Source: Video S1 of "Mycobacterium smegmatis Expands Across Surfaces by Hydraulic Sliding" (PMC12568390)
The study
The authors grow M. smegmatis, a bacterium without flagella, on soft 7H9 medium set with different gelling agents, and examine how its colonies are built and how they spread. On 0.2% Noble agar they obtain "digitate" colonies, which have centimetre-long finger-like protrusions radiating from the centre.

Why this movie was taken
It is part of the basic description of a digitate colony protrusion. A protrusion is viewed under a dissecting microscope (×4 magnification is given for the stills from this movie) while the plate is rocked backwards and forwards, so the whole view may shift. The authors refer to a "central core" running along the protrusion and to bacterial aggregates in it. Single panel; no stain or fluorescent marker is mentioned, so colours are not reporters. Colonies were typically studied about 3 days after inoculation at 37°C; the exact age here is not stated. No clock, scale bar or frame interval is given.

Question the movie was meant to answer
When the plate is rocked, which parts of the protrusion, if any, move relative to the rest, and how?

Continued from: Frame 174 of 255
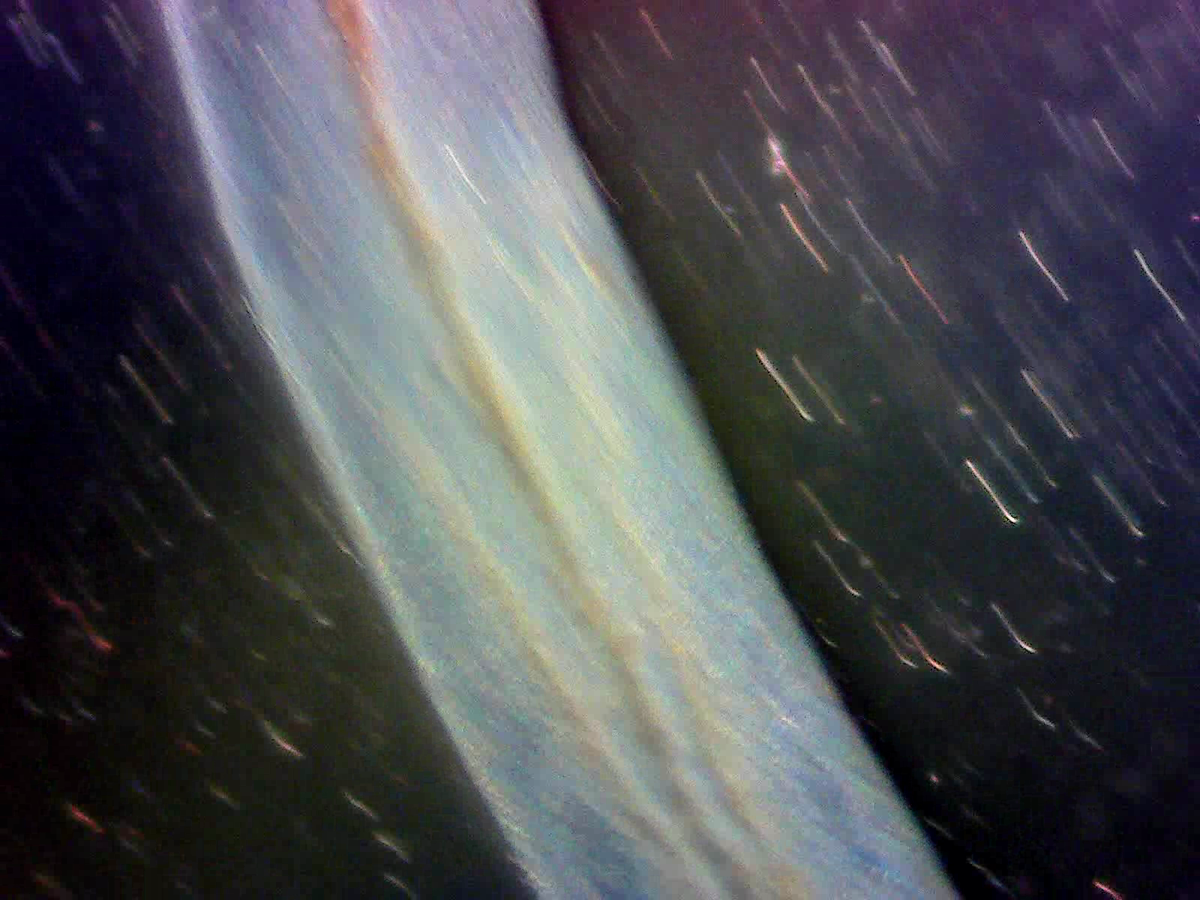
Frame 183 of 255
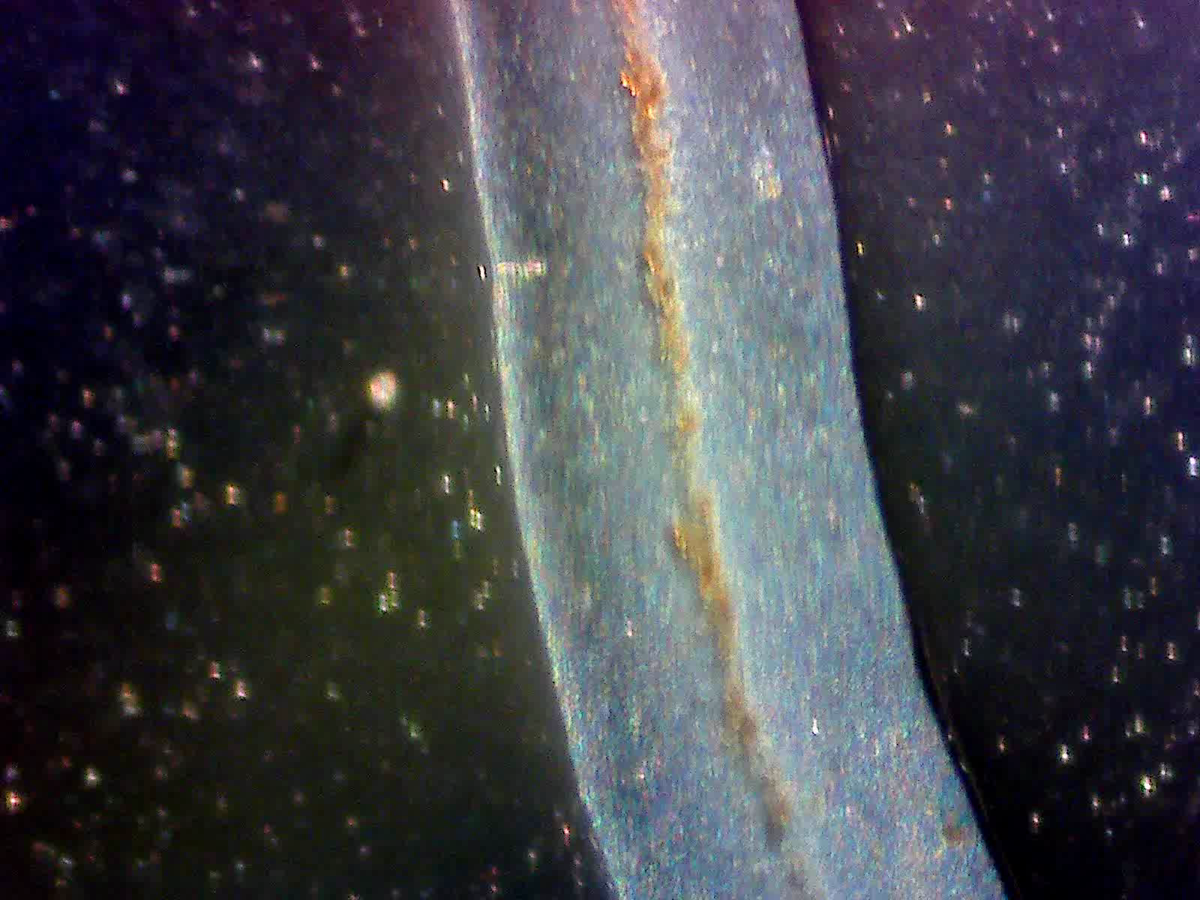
The core is held firmly in step with the plate through this interval, which is the strongest evidence yet that plate movement alone does not set it sliding. The plate shifts mostly lengthwise by more than one finger's width, yet a core clump with a sideways barb moves by the same distance as the small marginal aggregate and a bright speck on the finger, to within about a twentieth of that width. Drag in shallow liquid probably couples the clumps to the channel, and little tilt-driven flow seems to be acting.

The two pieces at the stepped joint also keep their spacing until they leave view, though without flow to pull on them this hardly tests their link.

The stretch now exposed, farther from the side strands, carries one clumpy core strand within an even, granular sheet. The side strands therefore flank only part of the core, so aggregates are organised differently along the finger. The barbed clump keeps its outline as the plate slows, as expected of cohesive cells.

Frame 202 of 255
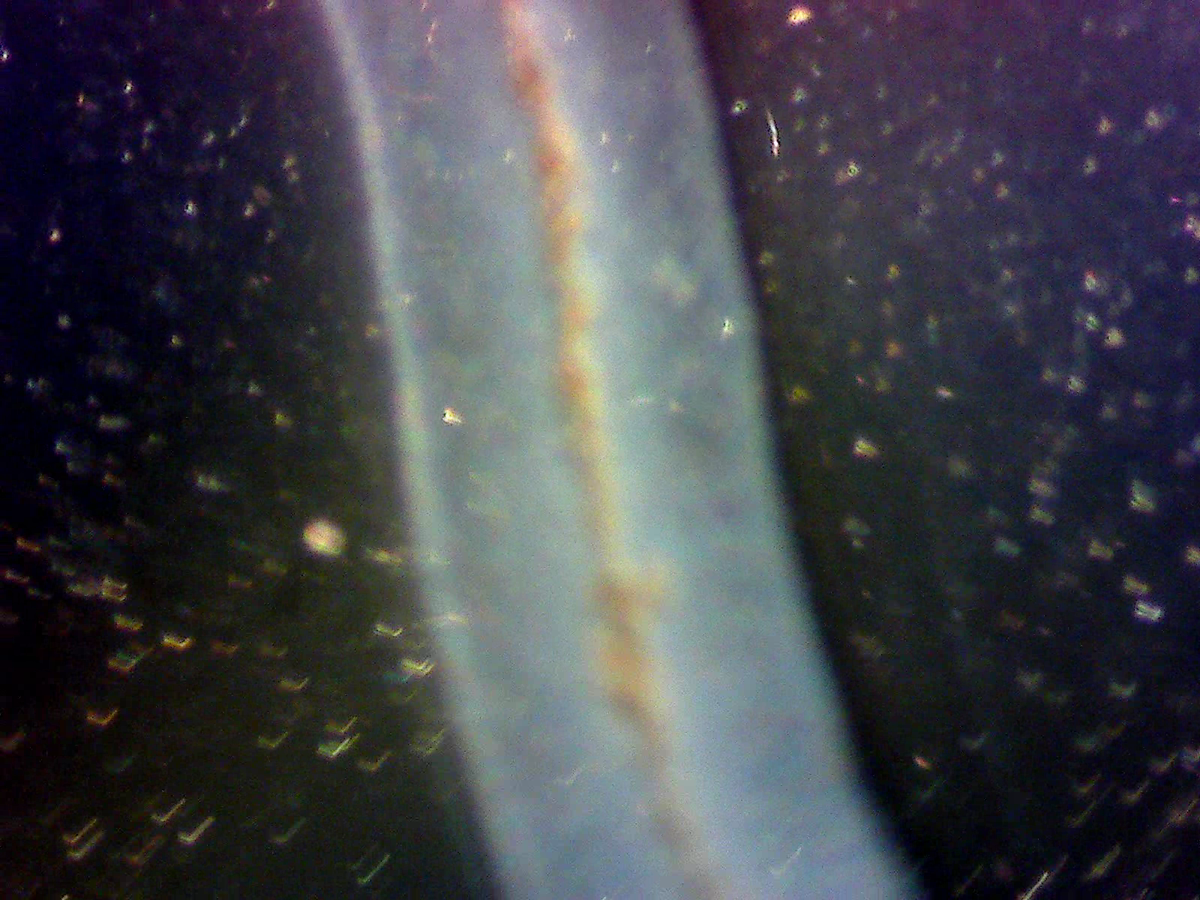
The core begins slipping again after riding with the plate, now away from the end with the side strands. At first the barbed clump keeps its distance from the pale aggregate in the sheet while the plate shifts lengthwise. As the finger drops out of focus, as expected if rocking tilts or lifts its surface, the clump draws closer to that aggregate by rather more than a tenth of the finger's width. The pale aggregate lies in the finger itself, so a changed viewing angle is unlikely to explain the slip, which is real but modest.

The clump meanwhile changes form: its barb, first on one side of the strand, gives way to an arm on the other, and a swelling next to it moves closer. Probably the clump rolls or folds on loose tethers as liquid pushes neighbouring parts unequally, bunching the strand without visibly breaking it. The thicker stretch of the core near the pale aggregate hardly slips, so motion is again uneven. The clump's steady outline earlier therefore reflected weak flow, not stiffness. The sheet's lost graininess and the core's softer outline are defocus, so they do not show cells dispersing.

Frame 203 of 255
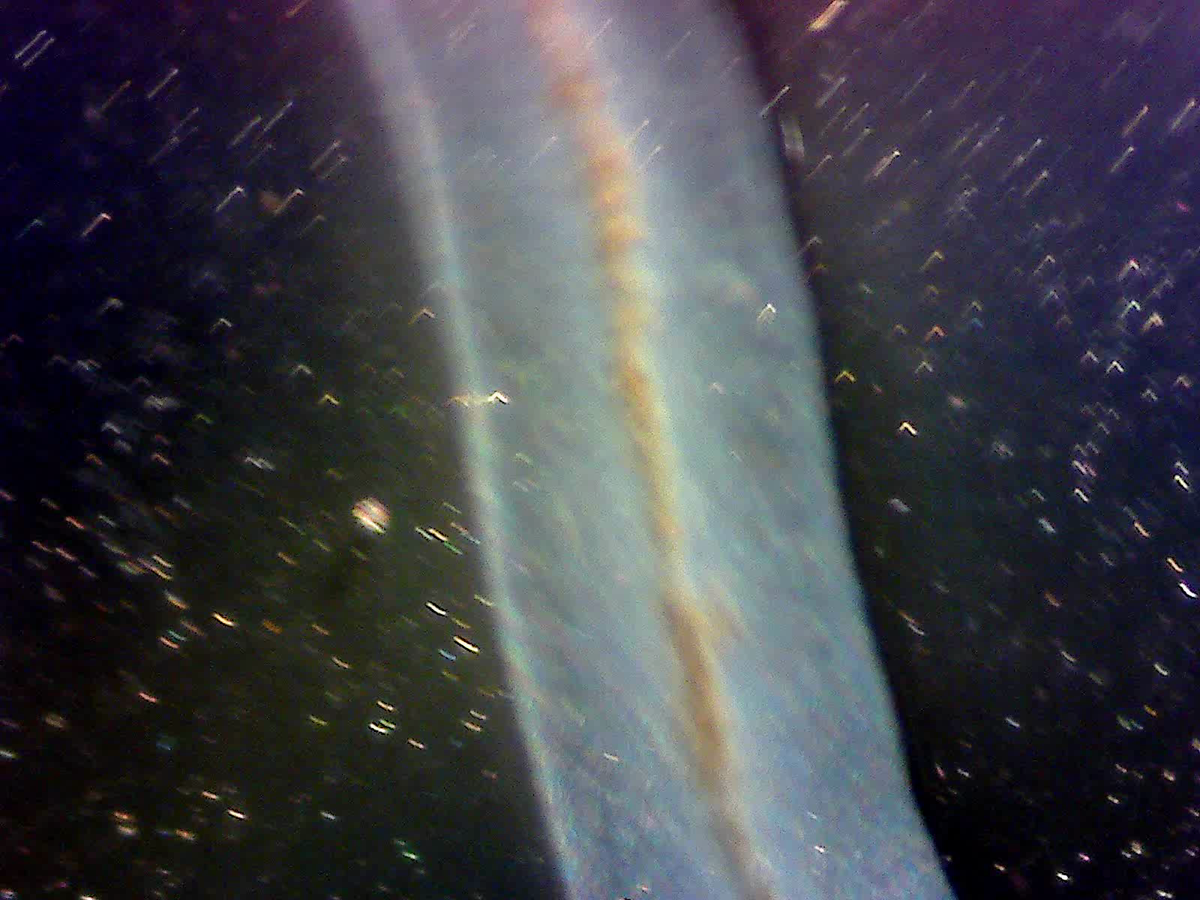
The core is mostly riding with the finger, but its armed clump has probably begun to slip back toward the end with the side strands. The finger as a whole, meaning both margins, a dark patch in the cell sheet and the core, shifts sideways past the sharp specks by roughly a twentieth of its width, while the core keeps its place midway between the margins. Liquid flow in the channel would not carry the margins too, so this is more likely a change in viewing angle, with specks lying at a different depth from the softly focused finger.

Against the sheet's own features, the armed clump advances along the finger by less than a tenth of its width, undoing part of its retreat, and an upstream part of the core moves hardly at all. Slight stretching of flexible links would fit, but so would blur. The arm's slanted outline and the sheet's hatching follow the blur, so neither shows cells rearranging.

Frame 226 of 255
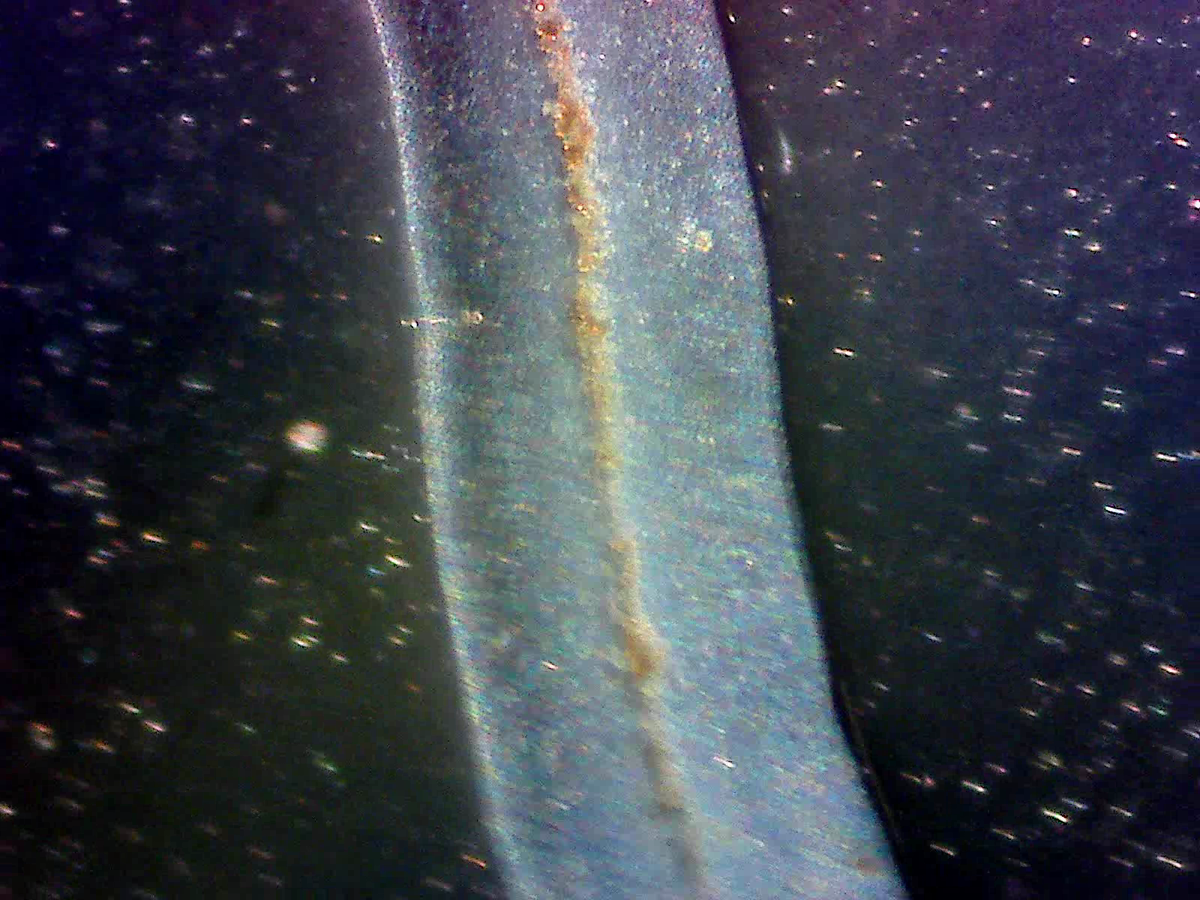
The armed clump makes one of the longest runs of the movie, about two-thirds of the finger's width toward the end with the side strands. Roughly half of that run comes after the plate has stopped, with each step shorter than the last, as expected of liquid settling against viscous drag. The clump passes a swelling of the strand that keeps its place, draws away from it along a thin, sinuous stretch, and reaches the edge of view. The thicker core upstream does not move at all meanwhile. Loose clumps therefore ride the liquid past a strand that is held, perhaps by its links or by contact with the channel bed.

As the tilt then changes, the remaining core clumps move little against the small pale aggregate in the sheet near the margin. Toward the end the swelling draws about a tenth of a width closer to that aggregate. Foreshortening from tilt may explain part of this, rather than the core bunching.

The sheet is evenly granular again whenever it is in focus, confirming that its lost graininess was defocus, and its granules hold still while the armed clump runs beneath or beside them. A darker lane beside one margin could reflect displaced cells or liquid, but changing light on a tilted surface is as likely.

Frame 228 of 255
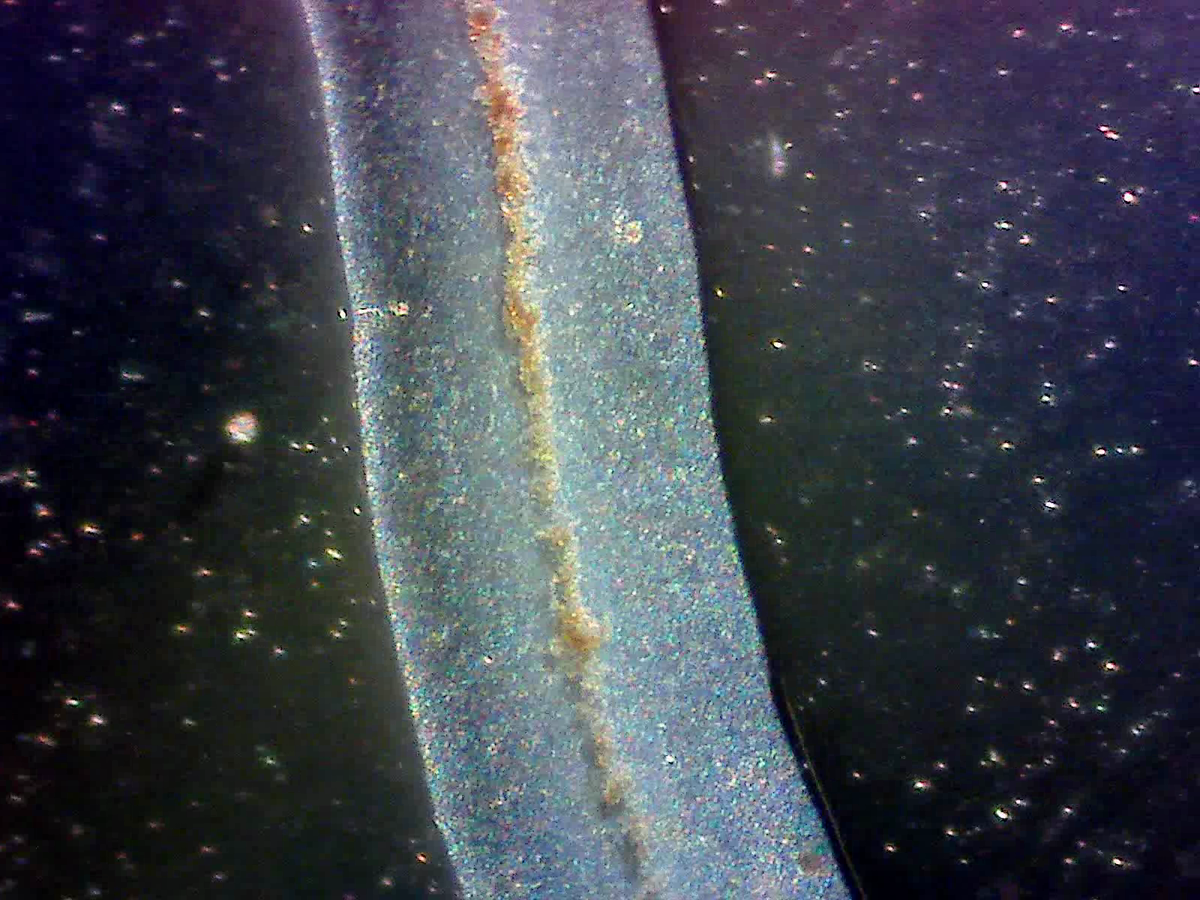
The core mostly rides with the plate again, but its thinner half probably creeps along the channel and bunches slightly. The plate shifts sideways by about a fifth of the finger's width, yet the core keeps its place between the margins, so drag and the channel's shape probably stop it from swinging across.

Lengthwise, the core swelling draws closer to the thicker stretch by about a twentieth of the width, while that stretch hardly slips against the sheet's pale aggregate. Landmarks in the sheet do not close up, so foreshortening cannot explain this, and some real bunching may also have contributed to the earlier approach. Weak residual flow acting on flexible links would fit, although the slip is near the limit set by the earlier blur.

As motion slows, the core resolves into a continuous string of small clumps with a ragged fringe. The darker lane keeps its place beside the margin, giving no sign of cells or liquid flowing sideways.

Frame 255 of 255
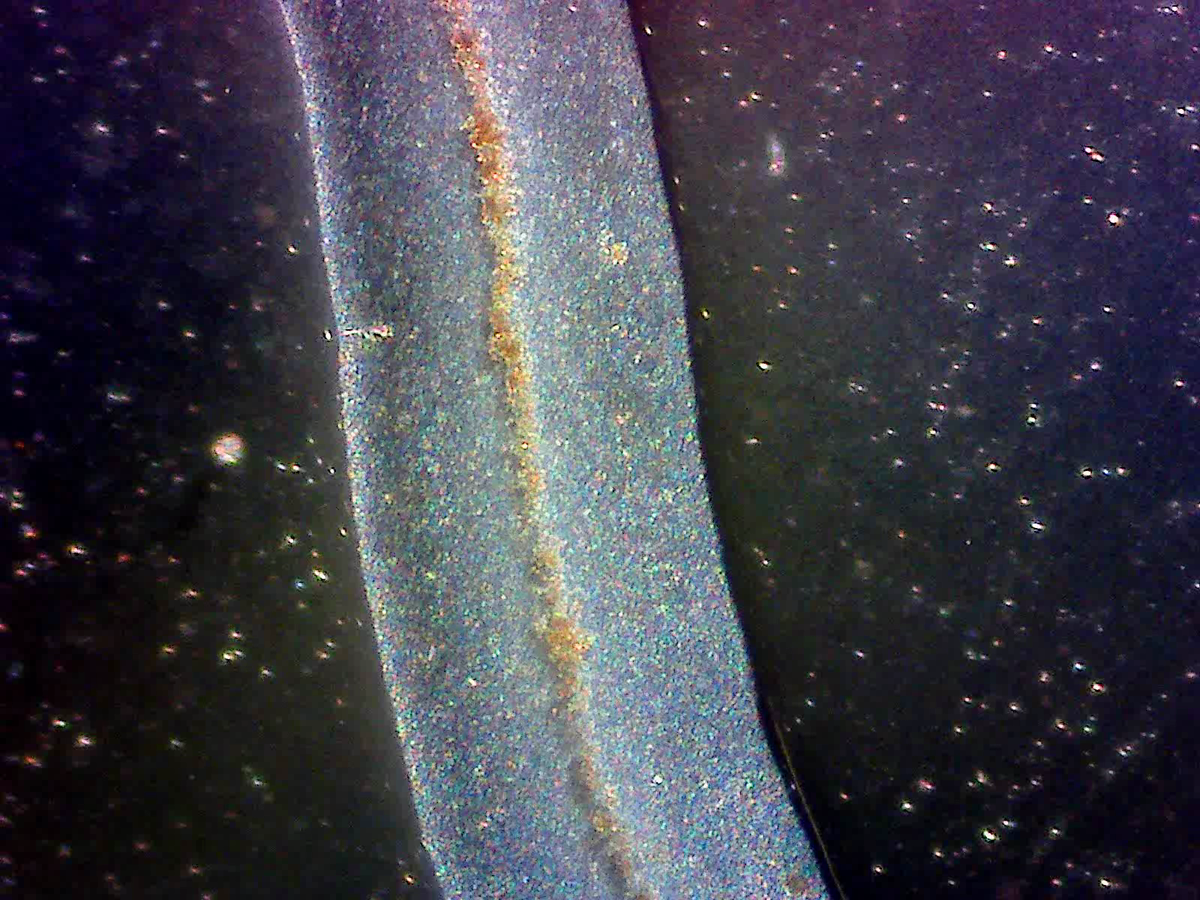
The core has come to rest in its channel, which suggests the liquid has levelled and no longer pulls on it. During small early plate shifts, the core clumps, the sheet's pale aggregate and the agar landmarks move together; later, as the plate becomes almost still, the core does not glide on as it did after some earlier stops. Clump spacing varies by less than about a twentieth of the finger's width, no more than the uncertainty. The creep and bunching I suspected last time soon ended, or were just blur.

The darker lane persists unmoved beside the margin, so shading on the finger's surface is likelier than displaced liquid.

Across the whole movie, the central core is the part that clearly slides, reversing lengthwise as a flexible, cohesive string with looser clumps riding along it, while the margins hold. The granular surface above it keeps one fixed pattern through the rocking cycles, so it behaves as a stationary film over the mobile core. That fits passive transport in a liquid-filled channel, although the liquid itself is inferred, and movement of single cells beneath the film cannot be seen.

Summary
The protrusion behaves like a shallow channel holding a loose strand of clumped, non-flagellated cells beneath a stationary granular film. The strand probably rides in liquid driven back and forth by tilt, with viscous drag ending each slide. At frame 1 the core lies along the middle of the sheet. By frame 23 it has slid lengthwise by about six-tenths of the finger's width and mostly returned. It makes a longer round trip by frame 47, then surges about one whole finger width and swings back by frame 66. Between frames 73 and 104 it glides while the plate is still, then reverses again. Another out-and-back slide fills frames 105–137, when a group of amber clumps runs four-fifths of a width. A smaller slide follows by frame 169. The core rides with the plate through frame 183 and retreats modestly by frame 202. An armed clump then runs about two-thirds of a width, partly after the plate stops (frames 203–210). The core is at rest by frame 255. It bunches, stretches and turns without visibly parting. The margins, marginal aggregate and sheet granules keep their places relative to one another; their shifts against agar specks are a changing viewing angle.

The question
The movie answers what moves clearly, and why only partly. The central core and clumps beside it slide lengthwise, back and forth, by up to about one finger width. The best evidence is frames 1–23, 24–47 and 47–66, plus frames 75–88, 122–128 and 204–210, when slides occur with the plate still. The margins, side strands and marginal aggregate keep their places. The granular surface keeps the same pattern even above the core, so the visible film does not flow. Clumps move unequally, so the core is flexible. Tilt was not recorded, but reversals accompany focus and viewing-angle changes, as rocking would give. Liquid flow is inferred; elastic recoil of a tethered strand could contribute to the returns. It is supported by the authors' companion movie, described as showing bacterial suspension moving over a bottom layer once the pellicle is removed.

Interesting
1. A fixed film seems to roof the moving core: after each rocking cycle the granules have the same arrangement (for example frames 88 and 101) although the core has shifted. It is probably the pellicle named in the companion movie. I am confident that the surface is still, less sure that it is the pellicle. Marker particles on the surface, beads beneath it and cross-sections would test this.

2. The core is not one rigid strand. Some clumps run past neighbours that stay put (frames 124–137 and 204–210), yet the strand holds together. Cords or matrix may link and partly anchor it while looser clumps ride the liquid. Unequal motion is clear, its basis a guess. Micromanipulation, electron microscopy and cording or matrix mutants would test it.

3. The core stays near the midline throughout its slides. Liquid may be deepest or fastest there, gathering clumps, or the core may be tethered at an end outside the view. I am confident of the position but unsure of the cause. Depth profiling, bead velocimetry and cutting the core at either end while rocking would distinguish these.

